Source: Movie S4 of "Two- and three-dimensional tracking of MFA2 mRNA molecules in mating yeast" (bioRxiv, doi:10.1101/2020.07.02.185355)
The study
The authors film granules of MFA2 mRNA, which encodes the mating pheromone a-factor, in living budding yeast (Saccharomyces cerevisiae, MATa) treated with α-factor. This treatment makes cells grow a mating projection called a shmoo. They track granules in 2D and 3D to classify their motion and measure their speed.

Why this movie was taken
It is an example of 3D tracking in wild-type cells (strain ySA056) after 2 h in 3 nM α-factor. MFA2 mRNA carries U1A-binding sites and is seen through U1A-GFP (green); bright spots are mRNA granules. Confocal z-stacks (six to seven planes, 0.5 µm apart) were taken about every 2 s for about 243 s and are shown as projections. Several cells are in the field; the central one has a well-developed shmoo. Coloured line segments mark the track of one granule in that cell, coloured by time (bar, bottom right). Clock and 3 µm scale bar at bottom left.

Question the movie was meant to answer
How does an individual MFA2 mRNA granule move, and where does it go, in a cell with a shmoo?

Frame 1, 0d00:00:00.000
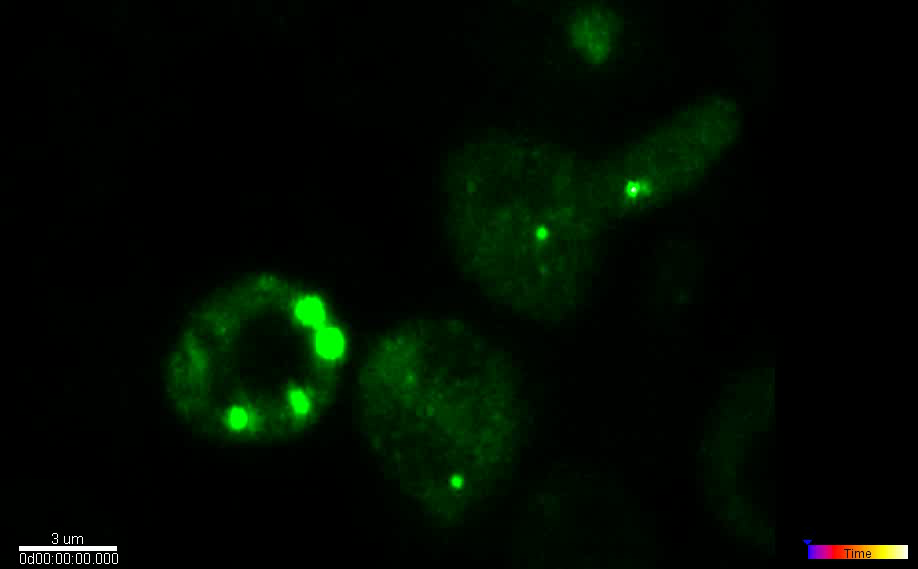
These MATa cells have been responding to α-factor for two hours. The pheromone receptor Ste2 signals through a G protein and MAP kinase cascade, which arrests cells in G1, induces mating genes such as MFA2, and directs Cdc42 and actin cables to one site, where the wall grows out into a shmoo. MFA2 encodes the a-factor precursor. In earlier work its mRNA gathered in granules associated with P-bodies, which moved toward the shmoo, where local translation could supply pheromone near the partner. The movie asks whether one granule travels directionally, diffuses or stays confined.

The central cell is already strongly polarized, with a projection roughly 5 µm long. U1A-GFP marks one compact granule in its body and another, the brighter one, just inside the shmoo near the neck, well short of the tip. The dim cytoplasmic haze is probably unbound U1A-GFP plus dispersed transcripts. The lower cell holds one granule near its narrowed end, perhaps a short projection. The round cell shows no shmoo and carries four much larger granules around a dark region, probably the vacuole; high reporter expression or stress could explain its excess. One frame gives position only, so how the neck granule got there remains open.

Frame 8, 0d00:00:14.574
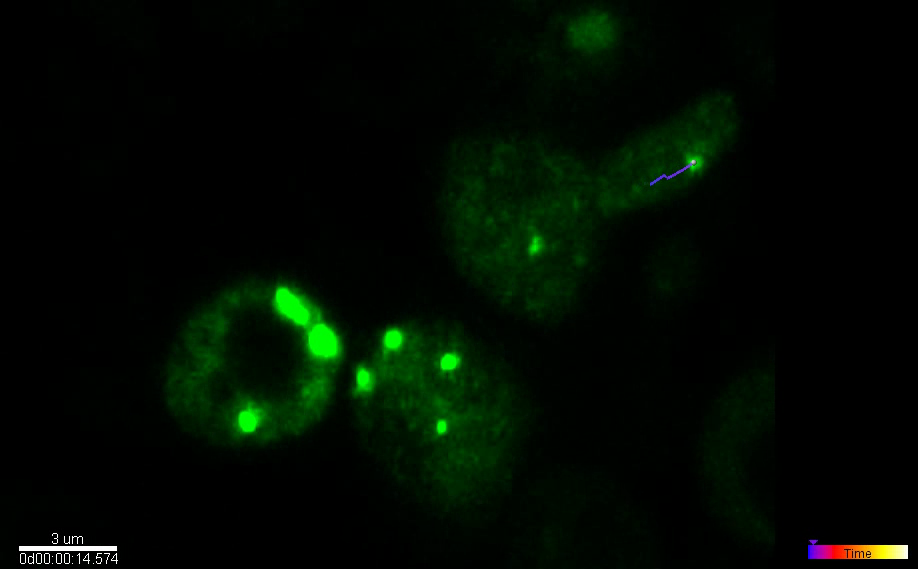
The central cell is carrying its tracked MFA2 granule outward along the shmoo. The granule barely moves for about 4 s, advances, slows near 10 s, then advances again, covering about 2 µm toward the tip with about 2 µm still to go. Its net speed is near 0.14 µm/s, with steps up to about 0.25 µm/s. Every step points tipward and the path is almost straight, which fits myosin transport on actin cables; P-bodies in dividing yeast need Myo4 and She2 to enter the daughter [PMC4053424]. Diffusion guided by the narrow tube remains possible but would seldom run this straight. At 6 s two spots lie about 0.6 µm apart along the axis: one granule caught twice while moving, or two. The granule in the cell body only jitters locally, so the two granules behave differently within one cytoplasm.

The lower cell's granule left its narrowed end within 2 s, so it was not anchored there. By 14.6 s several spots lie instead in the opposite half of that cell: one fast granule caught in successive planes could produce them, as could several granules, so this is not proof of new assembly. In the round cell the upper granule lengthens along the periphery while its neighbour stays put.

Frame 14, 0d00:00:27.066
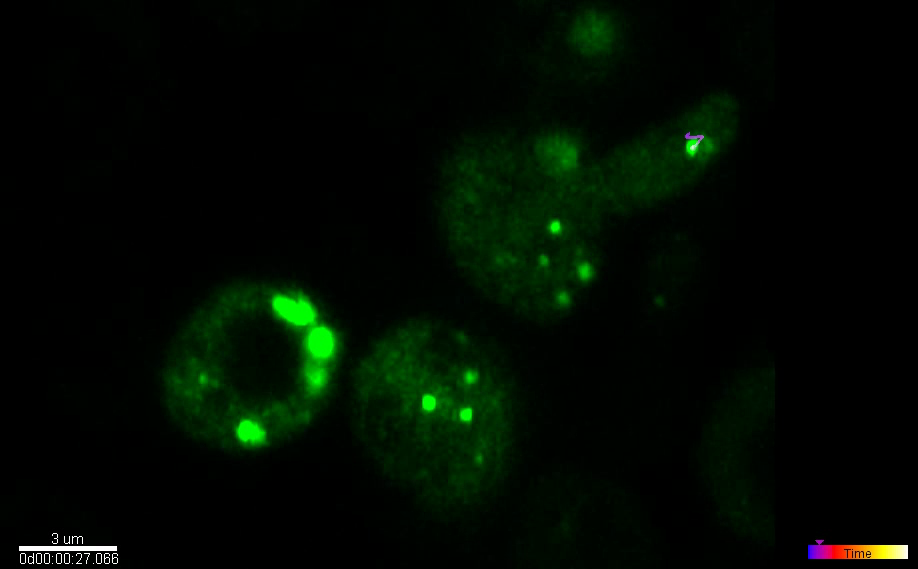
The tracked MFA2 granule has stopped advancing and now wanders roughly 1.3–1.8 µm short of the shmoo tip. It first jumps about 0.8 µm in 2 s, near 0.4 µm/s and mostly across the shmoo, then for 10 s makes small steps that reverse, staying within roughly 0.5 µm. A longer pause with reversals suggests release from a transport track, tethering or confined diffusion. The sideways jump weakens the case for continuous myosin transport along the axis, though it could reflect a switch between actin cables.

In the cell body, the main granule, if it is the same one, shifts about 0.7 µm toward the shmoo side by 19 s and lingers there, so it is not merely jittering. Extra spots appear by 25–27 s with a diffuse patch near the neck, which could be a large granule just outside the sampled planes or, less likely, the nucleus holding unbound U1A-GFP. Such sudden appearance probably reflects movement into the sampled planes rather than assembly. The lower cell's outline rounds as its granules rearrange, so cell rolling may inflate their apparent motion. The round cell's large upper granules remain nearly fixed.

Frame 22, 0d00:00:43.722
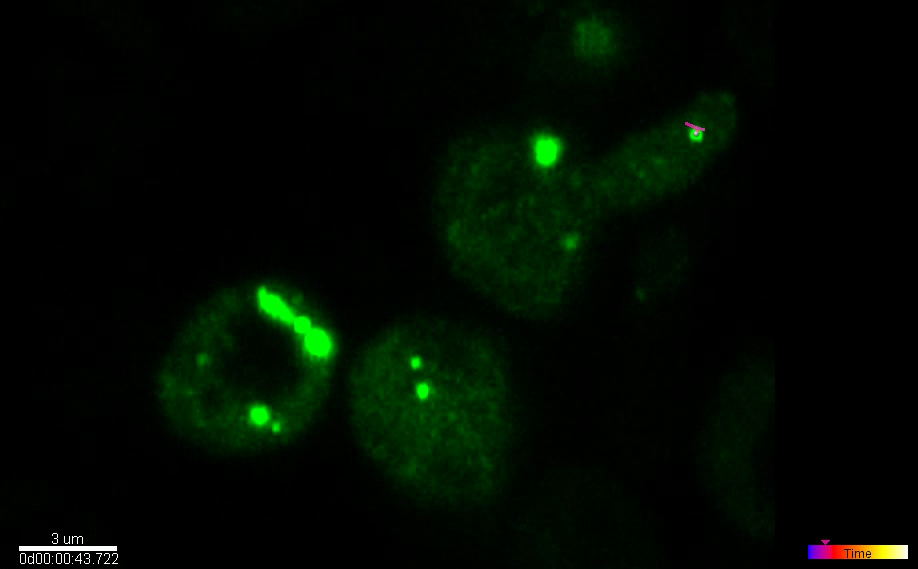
The tracked MFA2 granule remains confined near the shmoo tip. It makes back-and-forth steps over roughly 1 µm, between about 1.2 and 2 µm short of the end, and finishes only about 0.3 µm closer than at 27 s. The largest step, between 31 and 33 s, covers about 0.8 µm (near 0.4 µm/s) and is partly across the shmoo. This near-zero net progress after the early advance fits loose tethering or diffusion in crowded cytoplasm better than continued motor transport. Tethering to actin, ER or vesicles at the polarized site is a guess.

Near the neck of the central cell, a large, compact granule is bright at 29 s, fades to a patch by 42 s and is bright again at 44 s, as expected of one granule moving through the sampled planes. The smaller cell-body spots drop to one dim one, leaving or merging.

In the round cell, the elongated granule stretches and breaks into beads reaching its neighbour, which itself stays put. This suggests cohesive but deformable assemblies, although separate overlapping granules could look alike.

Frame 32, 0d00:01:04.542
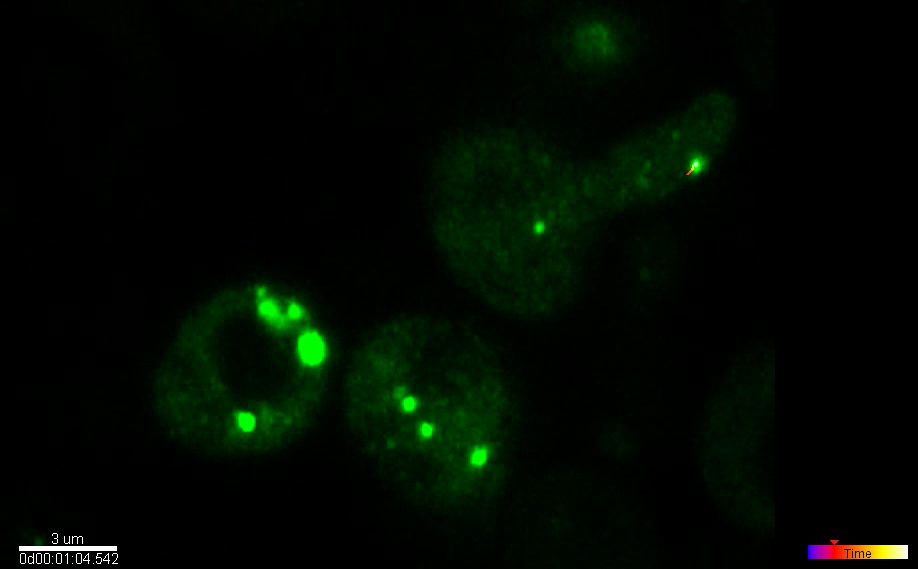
The tracked MFA2 granule abruptly leaves its position near the shmoo tip, retreating toward the neck and crossing to the opposite side of the projection. It covers about 1.3 µm by 50 s, most of it in a single step near 0.4 µm/s, then stays within roughly 0.5 µm beside the lateral cortex while creeping back tipward. It ends about 2.3 µm from the tip, so the tether I suggested must have been weak or transient. Confinement broken by jumps fits brief captures on actin, membrane or other structures between free excursions, though one fast step cannot separate motor transport from diffusion.

The large granule beside the neck blurs and disappears by 58 s, probably leaving the sampled planes rather than disassembling. The small cell-body granule drifts about 1 µm away from the shmoo side.

In the lower cell, two granules overlap and separate within about 2 s, so they pass or touch without fusing. The round cell's beads repeatedly join and part, favouring a cluster of granules over one deformable body.

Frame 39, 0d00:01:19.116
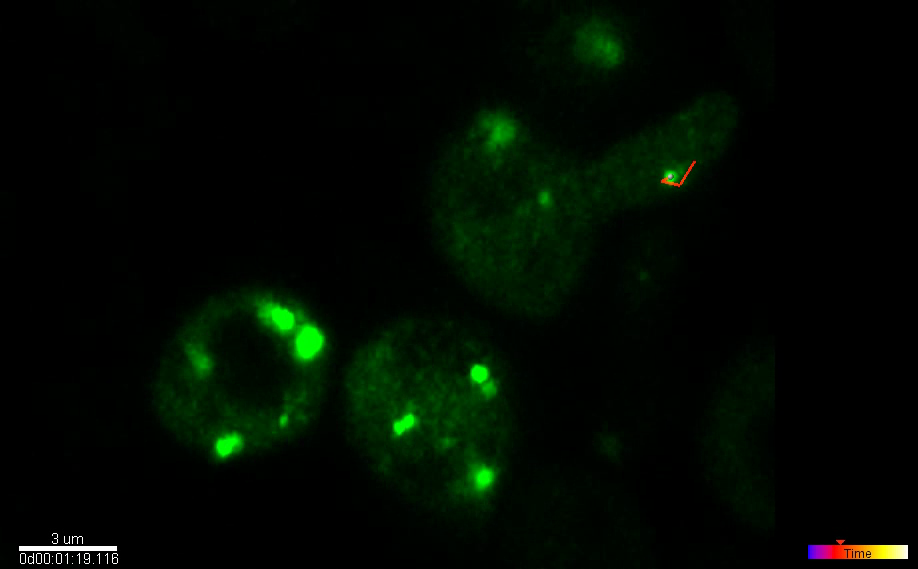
The tracked MFA2 granule makes another retreat after about 6 s of near standstill beside the lateral cortex. Between 71 and 75 s it moves about 0.8 µm back along that side, then steps 0.6 µm further neckward within 2 s before reversing slightly, ending about 3 µm from the tip. Dwelling punctuated by backward moves argues against stable anchoring at the tip. Release and diffusion could explain it, as could short transport runs. The granule is dim and blurred near 75 s, probably shifting in depth, and the plotted track lies about 0.4 µm from the visible spot, so that step's position and the link across it are less certain.

In the cell body, the small granule moves about 1 µm without lasting direction. A large bright granule appears within 2 s at 77 s, at the edge away from the shmoo, and is already blurred by 79 s; it may be the missing large granule re-entering the sampled planes, or another.

The lower cell's granules touch and separate again, reinforcing contact without stable fusion. The round cell's lower granule travels about 1 µm along the periphery while its largest stays put.

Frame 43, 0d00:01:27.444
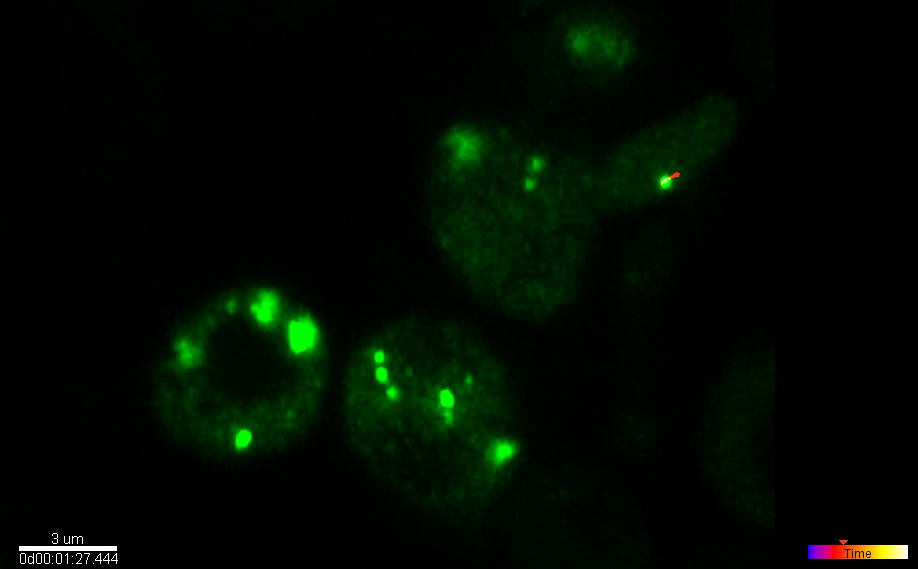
The tracked MFA2 granule is lingering beside the lateral cortex of the shmoo, moving between nearby positions without making headway. It creeps about 0.3 µm back tipward by 81–83 s, drops 0.5 µm neckward within 2 s, then stays put by 87 s, almost exactly where its last retreat had taken it and about 3 µm from the tip. Returning to the same spot fits confined diffusion or weak rebinding to a cortical or membrane site, and gives no sign of tip-directed transport.

In the cell body, the large granule sharpens, blurs again and shifts about 1 µm along the edge, supporting a persistent assembly moving in depth. The small granule resolves into two spots from 85 s. Splitting, a second granule arriving, or one granule caught in successive planes could explain this.

The lower cell shows the same ambiguity as a single spot becomes two, then a chain of three. Its upper granule apparently moves inward about 1.5 µm in 2 s, if identity holds, so some granules roam freely.

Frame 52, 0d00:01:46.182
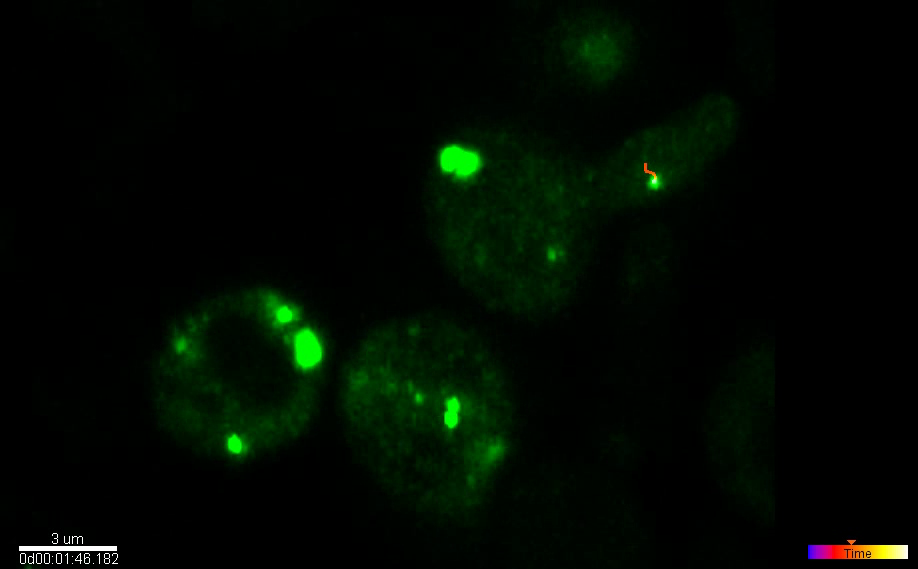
The tracked MFA2 granule is shuttling across the shmoo rather than along it. It leaves the lateral cortex and crosses about 1 µm toward the opposite side by 94 s, averaging near 0.16 µm/s, then drifts back by 106 s to within about 0.3 µm of its start, still a little over 3 µm from the tip. A reversible excursion with so little axial gain favours diffusion in the narrow cytoplasm or loose rebinding over tip-directed myosin transport. If the granule does rebind, the lateral cortex may be one site, since it came back there, but chance in so narrow a tube could do the same.

In the cell body, the large diffuse patch becomes compact and bright by 100 s, supporting a persistent granule moving in depth; its double form at 106 s could be two granules or one caught in successive planes. The small granule, if the same one, lingers, then jumps about 1.5 µm in 2 s, so fast steps are not confined to the shmoo.

In the round cell, the upper granule approaches its largest neighbour and touches it without lasting fusion.

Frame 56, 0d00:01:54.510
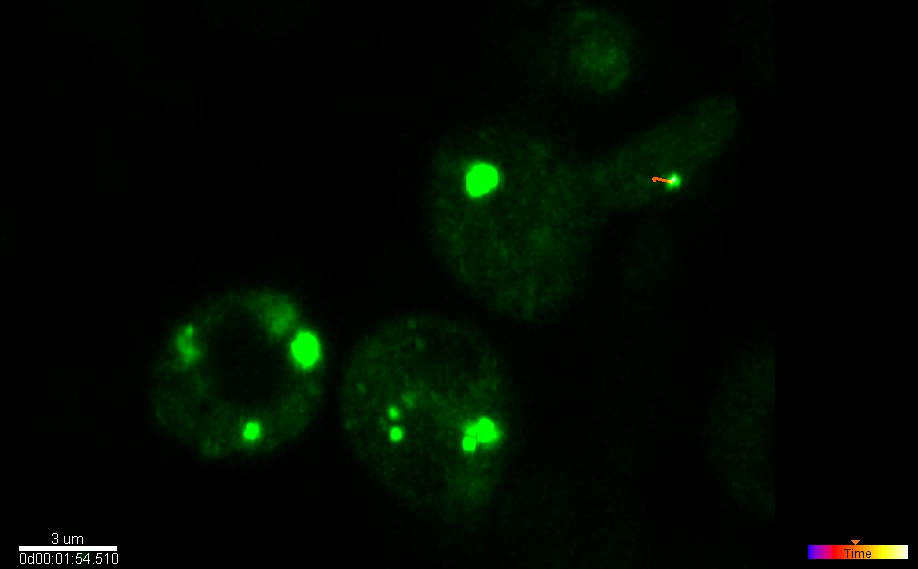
The tracked MFA2 granule has regained the lateral cortex of the shmoo in one brief move. It stays nearly still until 108 s, shifts about 0.6 µm by 110 s (near 0.3 µm/s), as much toward the cortex as toward the tip, then holds for 4 s about 3 µm from the tip. Another return to this side strengthens the case for weak cortical or membrane rebinding, although confined diffusion remains possible. A single diagonal step is not evidence of sustained motor transport.

In the cell body, the double-looking large granule becomes compact and moves inward about 0.9 µm, favouring one granule caught in successive planes, though two could have merged or overlapped. The small granule roams 0.7–1.1 µm per 2 s, then disappears, probably in depth.

In the lower cell, a large compact granule appears by 112 s where a diffuse patch had been, so the patch was probably a granule outside the sampled planes; a smaller granule then touches it. The round cell's upper granule blurs beside its fixed neighbour, which does not visibly enlarge, so departure in depth seems likelier than fusion.

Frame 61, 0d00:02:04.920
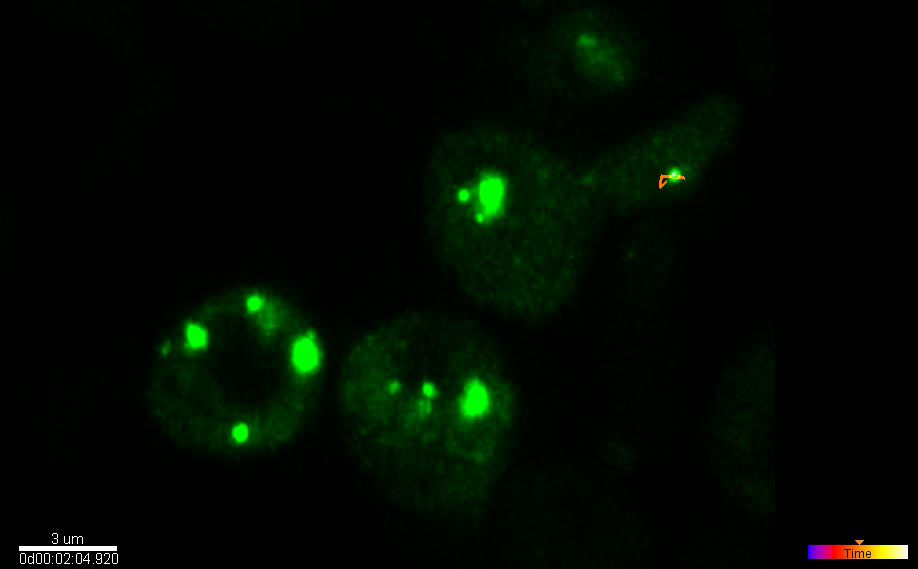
The tracked MFA2 granule is still confined beside the lateral cortex, just under 3 µm from the tip. It eases about 0.5 µm neckward by 119 s, shifts inward, then jumps about 0.7 µm back between 121 and 123 s (near 0.3 µm/s), ending within 0.2 µm of its start. This round trip again favours confined diffusion or weak rebinding over tip-directed transport. At 121 s a second spot lies about 0.5 µm tipward: one granule caught twice, or two, in which case the jump may be a change of identity.

In the cell body, a small granule apparently travels toward the large one, about 1.1 then 1.5 µm in successive 2 s steps. One or two small spots then flank it without visible fusion. Two consistent steps could be a brief transport run, but diffusion can also produce them.

The round cell's upper granule reappears and its blurred left granule sharpens, supporting movement in depth. The lower cell's large granule separates from its neighbours, then appears alone by 123 s; merging or departure in depth could explain that.

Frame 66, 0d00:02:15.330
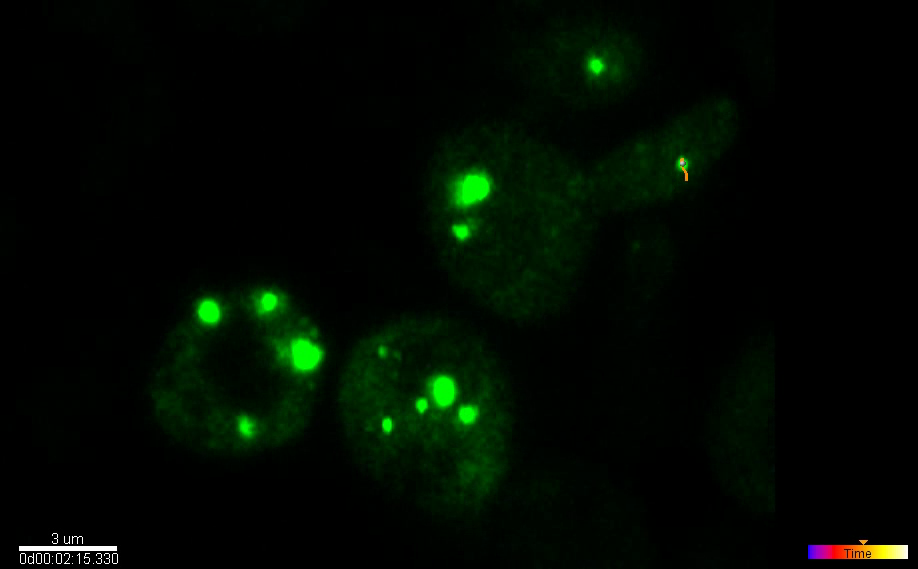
The tracked MFA2 granule goes through a quieter spell, edging off the lateral cortex instead of jumping. It shifts about 0.3 µm along that side by 127 s, barely moves until 129 s, then drifts inward and tipward before settling back slightly, ending about 2.5 µm from the tip. Net axial gain is only about 0.4 µm and no step exceeds roughly 0.2 µm/s, so confined diffusion or loose rebinding still explains it; a weak tipward bias cannot be excluded. Only one spot is clear in the shmoo throughout, which favours one granule having been caught twice at 121 s.

In the cell body, the large granule elongates, becomes double-lobed, then stands alone and compact at 133 s; by 135 s a small granule lies about 1.3 µm away. In the lower cell, a lobe beside the large granule is lost from view at 133 s, and a separate spot lies nearby by 135 s. Transient contact, or movement in depth, fits both better than fusion.

The round cell's left granule blurs, then sharpens about 0.8 µm along the periphery. A compact granule emerges from haze in the cell beyond the shmoo, probably entering the sampled planes.

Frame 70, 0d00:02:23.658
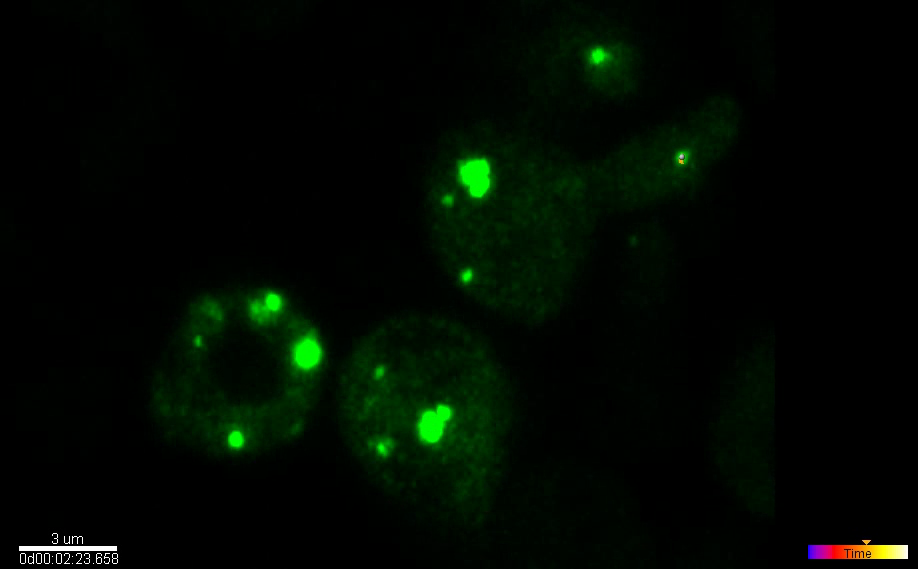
The tracked MFA2 granule settles into its quietest spell so far. For about 8 s it stays within roughly 0.2 µm, with no step above about 0.1 µm/s, around 2.5 µm from the tip. This pause comes after it edged inward from the lateral cortex, so cortical rebinding cannot explain all its dwelling; an interior structure such as ER or actin may hold it, or it may sit in locally crowded cytoplasm. The tipward bias I left open does not continue.

Granules elsewhere remain mobile, so the pause is local. In the cell body, the small granule apparently moves about 1.3 µm along the periphery away from the large one, mostly between 137 and 141 s, while the large one becomes double-lobed. In the lower cell, a smaller granule crosses inward, and by 143 s the large one touches a neighbour after apparently jumping over 1 µm, though identities could be swapped.

The round cell's left granule fades to haze, probably in depth, while its largest stays fixed.

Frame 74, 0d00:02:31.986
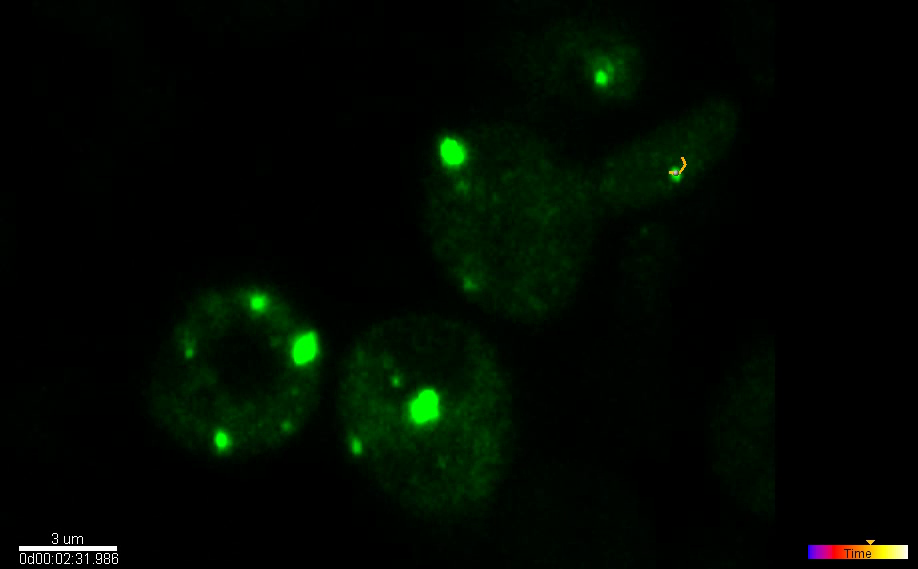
The tracked MFA2 granule ends its pause, slipping about 0.4 µm neckward and toward the side of the shmoo. It edges off by 146 s, steps about 0.4 µm by 148 s (near 0.2 µm/s), continues 0.3 µm neckward, then partly reverses, ending just under 3 µm from the tip. The interior hold was therefore brief, and this short, reversing excursion fits confined diffusion or weak rebinding better than motor transport. At 148 s a second spot lies about 0.5 µm neckward; the granule is near that position by 150 s and only one spot is clear, so one granule caught twice is likelier than two.

In the cell body, the large granule alternates between double and single forms as it moves about 1 µm to the periphery, favouring one moving granule over repeated splitting and fusion. The small granule vanishes, returns and dims, probably in depth.

In the lower cell, small neighbours touch the large granule, then are no longer resolved as it moves over 1 µm inward; overlap could mimic fusion. The round cell's largest granule stays put while a small one apparently overlaps its edge.

